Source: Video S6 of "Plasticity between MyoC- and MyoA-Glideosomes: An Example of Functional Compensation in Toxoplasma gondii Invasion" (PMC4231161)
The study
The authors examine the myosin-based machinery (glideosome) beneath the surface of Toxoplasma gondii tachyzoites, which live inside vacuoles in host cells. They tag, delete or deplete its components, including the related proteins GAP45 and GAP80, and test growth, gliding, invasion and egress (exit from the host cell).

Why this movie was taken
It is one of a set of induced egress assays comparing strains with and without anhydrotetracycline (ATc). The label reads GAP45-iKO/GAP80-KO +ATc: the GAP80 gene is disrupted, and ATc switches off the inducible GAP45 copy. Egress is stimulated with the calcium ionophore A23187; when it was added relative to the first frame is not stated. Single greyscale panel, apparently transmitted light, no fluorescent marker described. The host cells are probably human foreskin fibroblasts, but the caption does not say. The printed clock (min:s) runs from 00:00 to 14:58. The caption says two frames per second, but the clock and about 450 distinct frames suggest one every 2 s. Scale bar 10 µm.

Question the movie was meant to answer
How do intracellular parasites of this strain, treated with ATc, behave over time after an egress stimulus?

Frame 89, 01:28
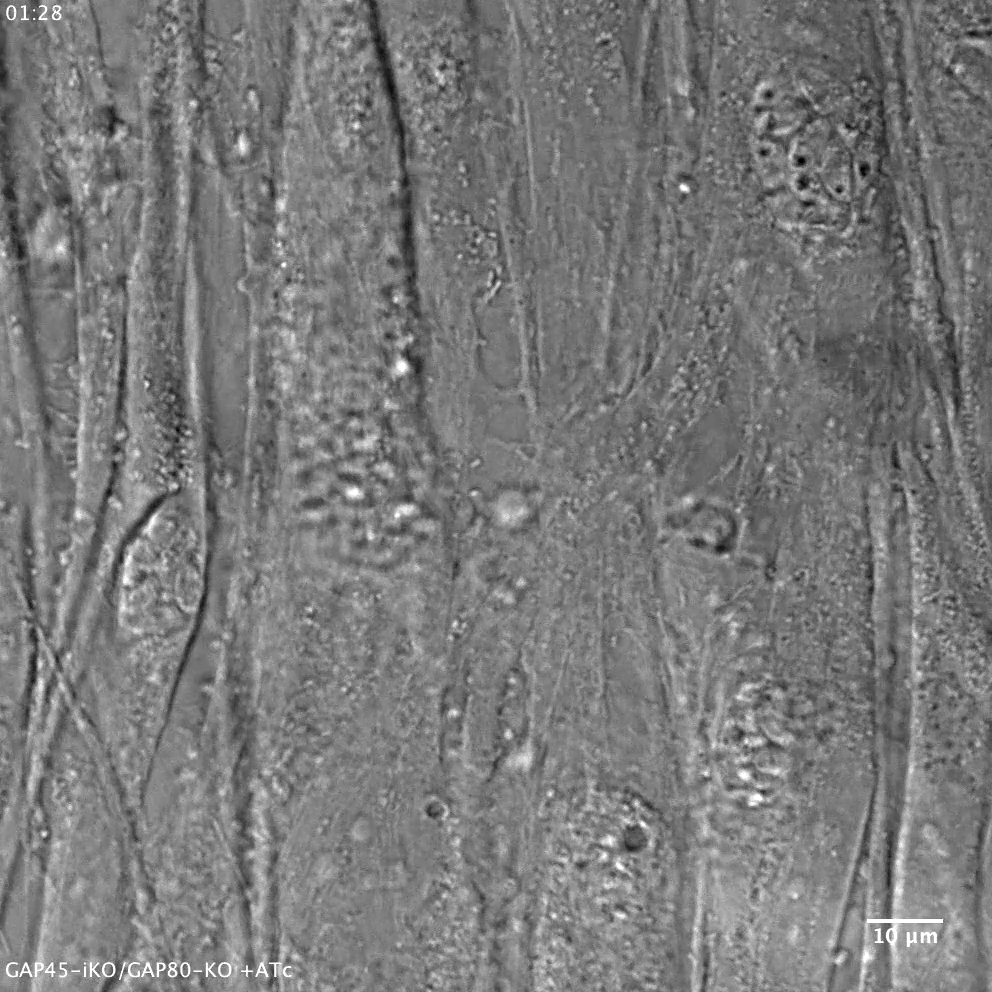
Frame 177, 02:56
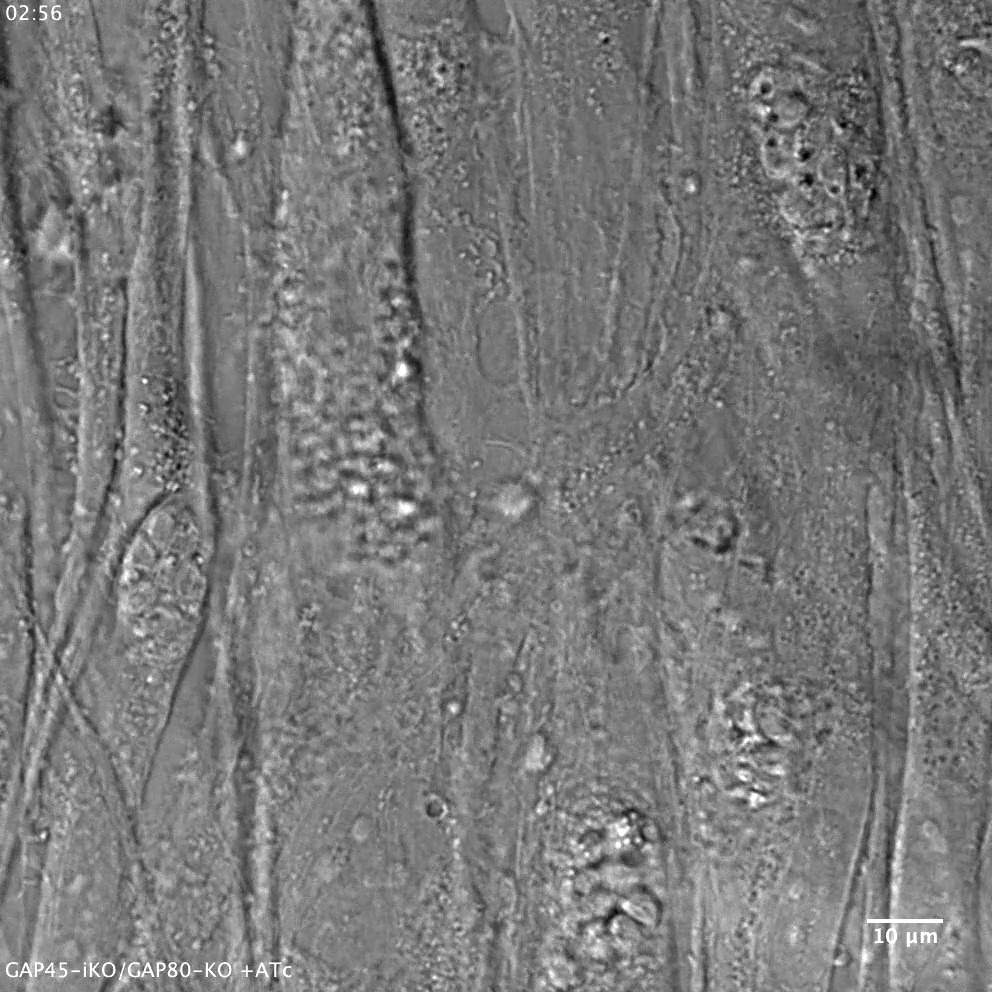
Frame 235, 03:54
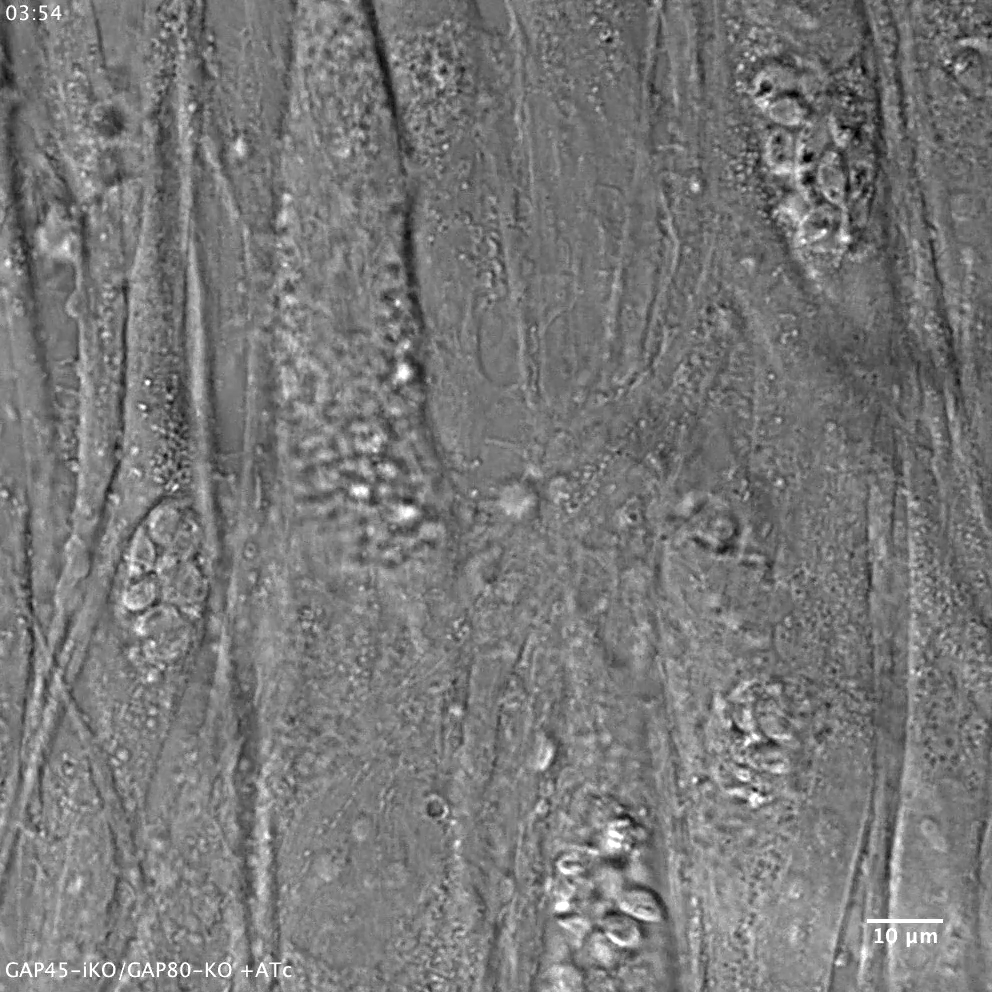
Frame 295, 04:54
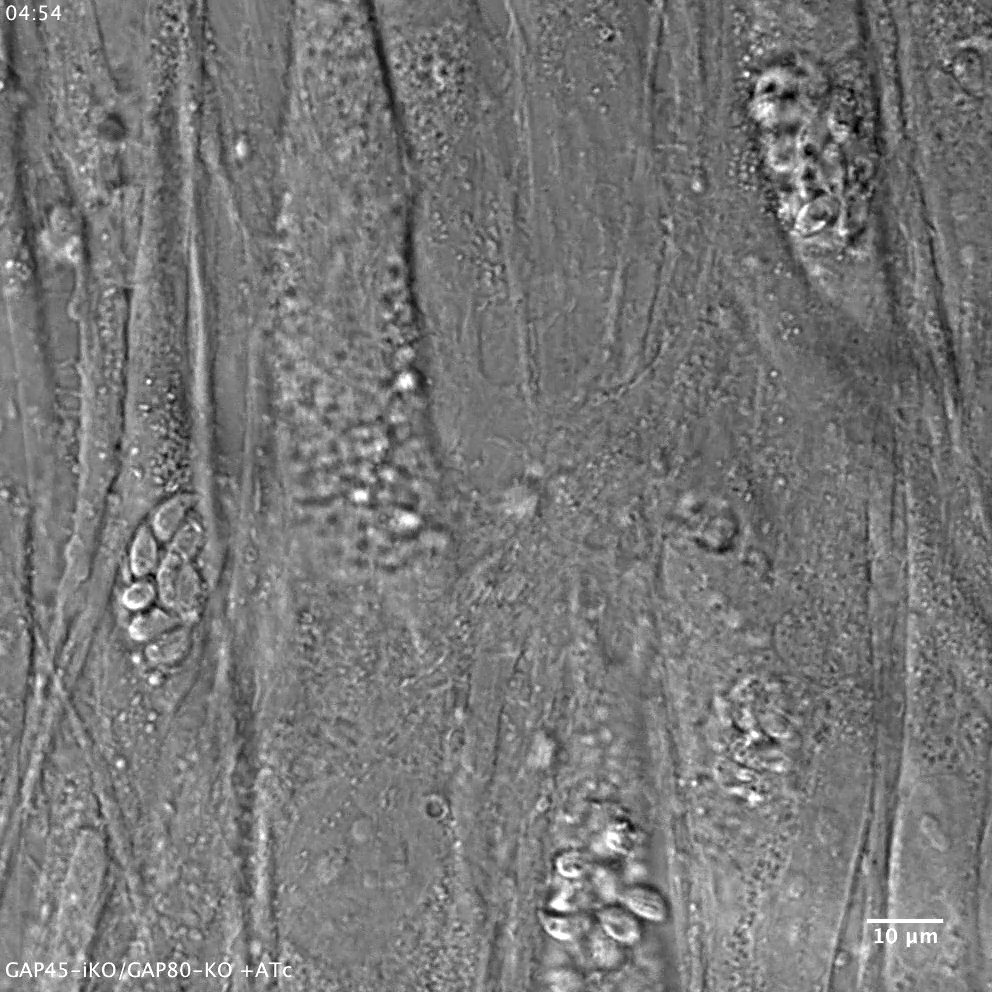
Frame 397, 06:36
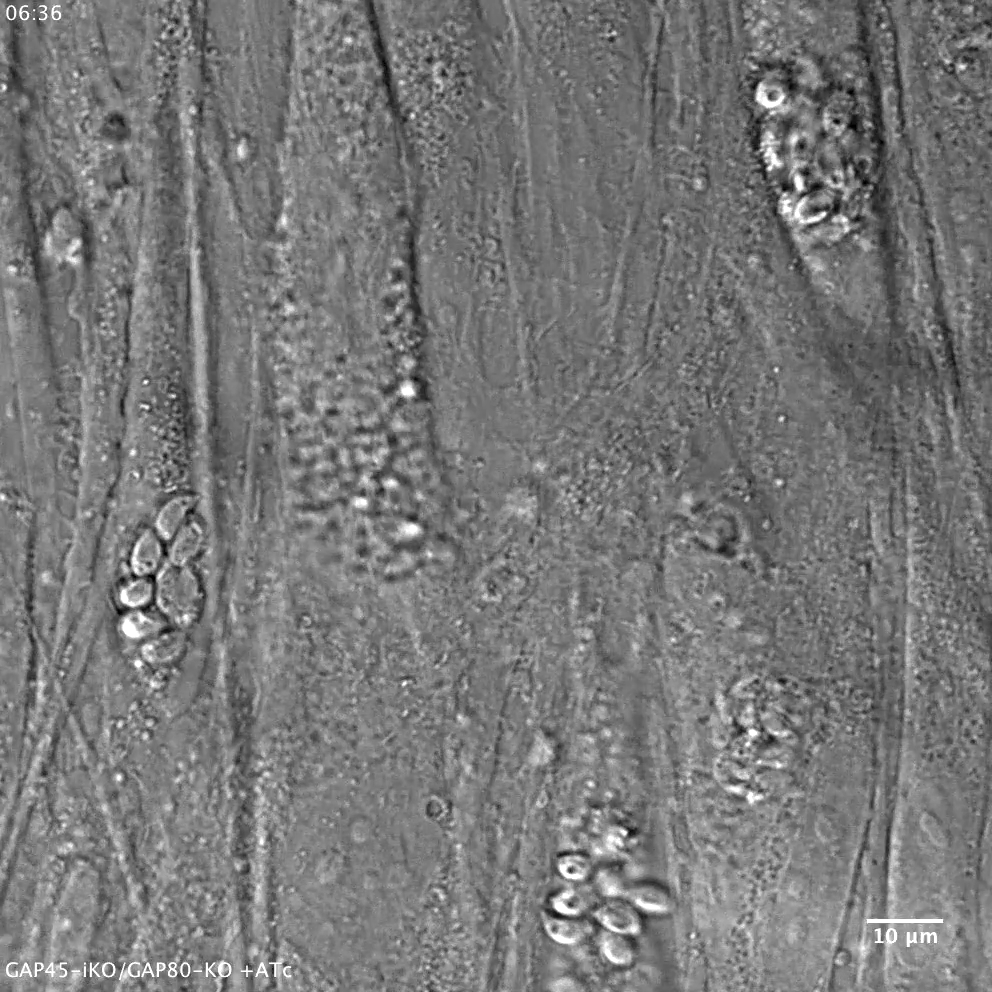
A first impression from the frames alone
Vacuoles switch one at a time to a sharply outlined state, minutes apart, without releasing parasites. Seen: parasites become individually distinct from about 02:00 in the lower central group, 02:30 in the upper-right group and 03:54 in the left-hand group. The change levels off near 06:00, while host areas keep nearly constant contrast. Established: calcium triggers microneme secretion, including a perforin that permeabilises the vacuole, and this does not itself need the motor. Inference: each vacuole may become leaky at its own threshold, so the movie could isolate the secretion and permeabilisation step of egress from propulsion. Dilution of the medium around the parasites would raise their optical contrast. Local tilting, host thickening or contraction could mimic it.

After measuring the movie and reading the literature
Stuck parasites sharpen vacuole by vacuole after stimulation
After a calcium trigger, parasites in three of four groups of motor-depleted Toxoplasma became sharply visible one group after another and mostly stayed put, which resembles the leak-without-exit step already described for another immotile mutant, although leakage was not measured here.

No leakage marker, z-stack, perforin mutant or unstimulated movie exists in this set, so the proposed mechanism could not be tested. What follows separates what is seen from what is inferred.

Toxoplasma normally leaves its host in two coupled steps. A calcium rise makes it secrete proteins that perforate the vacuole, and an actomyosin motor then drives it out. This movie shows parasites whose motor anchor is depleted, with ionophore added just before recording.

The first reader saw vacuoles sharpen one at a time without releasing parasites. Ordered sharpening is real in three of four clear groups. Local contrast rises 2.0-fold (lower-central), 1.6-fold (upper-right) and 1.45-fold (left); the right-hand group stays flat and four host regions change 0.8-1.2-fold. Half-rise comes at about 03:00, 03:48 and 04:24, and a tile map gives the same order.

The wording needs correcting. Each rise takes 1.7-3 minutes and runs from parasite to parasite, so it is not a switch. The central start coincides with a sudden recovery of fine detail across the field, so 02:00 is unreliable. In one of the three responding groups a parasite is displaced about 6 µm from the rest.

The other ATc-treated movie, S4, repeats the behaviour weakly: one of four groups sharpens clearly, two stay flat and one cannot be timed. In the four motile-strain movies, by eye, sharpening accompanies movement, and groups in S3 and S5 also start at different times. Staggering is therefore not special to this mutant.

The favoured explanation, at about 65%, is membrane leakage without propulsion. Against it, only four of eight depleted groups respond clearly, the spread within a group is slow, and fading of host edges proved non-specific. Parasites moving through focus as the host contracts, or rounding without leakage, remain possible. A separate threshold for each vacuole is untested.

The source paper reports failure to egress and plots about 5% egressed vacuoles with ATc; the passages read do not describe sharpening. The Table 1 image was not opened. The nearest known result is the AKMT mutant: immotile parasites become refractile under the same ionophore, read as host permeabilisation with an antibody test, and stay put. Vacuole leakage without motility, including a statement about glideosome mutants, and its dependence on perforin are also published. Actin-null vacuoles reportedly do not lyse, so this is no general rule.

What remains new is the timing in three groups of one strain. A vacuolar fluorescent marker with z-stacks would settle what the contrast reports.

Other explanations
1. Host contraction, rounding or tilt carrying parasites through focus: about 20% as main cause, and probably a contributor. For: bright out-of-focus parasites in central and left groups; upper-right host edge darkens and moves; the S4 top group partly lifts out of focus. Against: neighbouring host texture stays in focus, outlines sharpen in plane and gaps open. Needs z-stacks; not testable here.
2. Parasite rounding or swelling from calcium or from a weakened pellicle after GAP45 loss, without leakage: about 12%. For: parasites look rounded, and sharpening goes parasite by parasite. Against: a similar refractile change is published in a mutant not lacking GAP45. Needs a leakage marker; not testable here.
3. Refocus or compression for the whole effect: about 3%. For: detail recovery near frame 121. Against: host regions stay at x0.82-1.19 and the three onsets differ.

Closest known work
Nearest, PMC3164638 (opened): A23187-treated AKMT-null parasites become refractile, read as host permeabilisation, and fail to disperse; about 90% of vacuoles SAG1-positive. Same: stimulus, appearance, retention. Differs: gene, a leakage assay was done there, and no between-vacuole timing in the passages read.
PMC3514314 (opened): vacuole permeabilisation without gliding, DsRed marker; states glideosome mutants can break the membrane without motility. Differs: strain.
PMC4223073 (opened): ionophore permeabilises cells with cytochalasin-immobilised wild type but not plp1-null.
PMC5242020 (opened): scores 'lysis of the membranes without the release of parasites'; reports actin-null vacuoles unable to lyse at 72-96 h, which counts against a general rule.
PMC9113570, PMC6294395 (not opened): PLP1 and vacuole permeabilisation.
Left as new: only the timings in 3 groups of GAP45/GAP80-depleted parasites.

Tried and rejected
Whole-field focus or codec as sole cause: rejected by flat host regions and different onsets. Whole-field drift: rejected, the change is mainly confined to groups. Host-edge fading as a sign of host lysis: visible by eye for the left group only, but matched by falling control edges, so not used as proof. S4 left-edge onset: not usable because of the detail drop near frame 90. Automatic scale-bar length picked up lettering and was discarded.

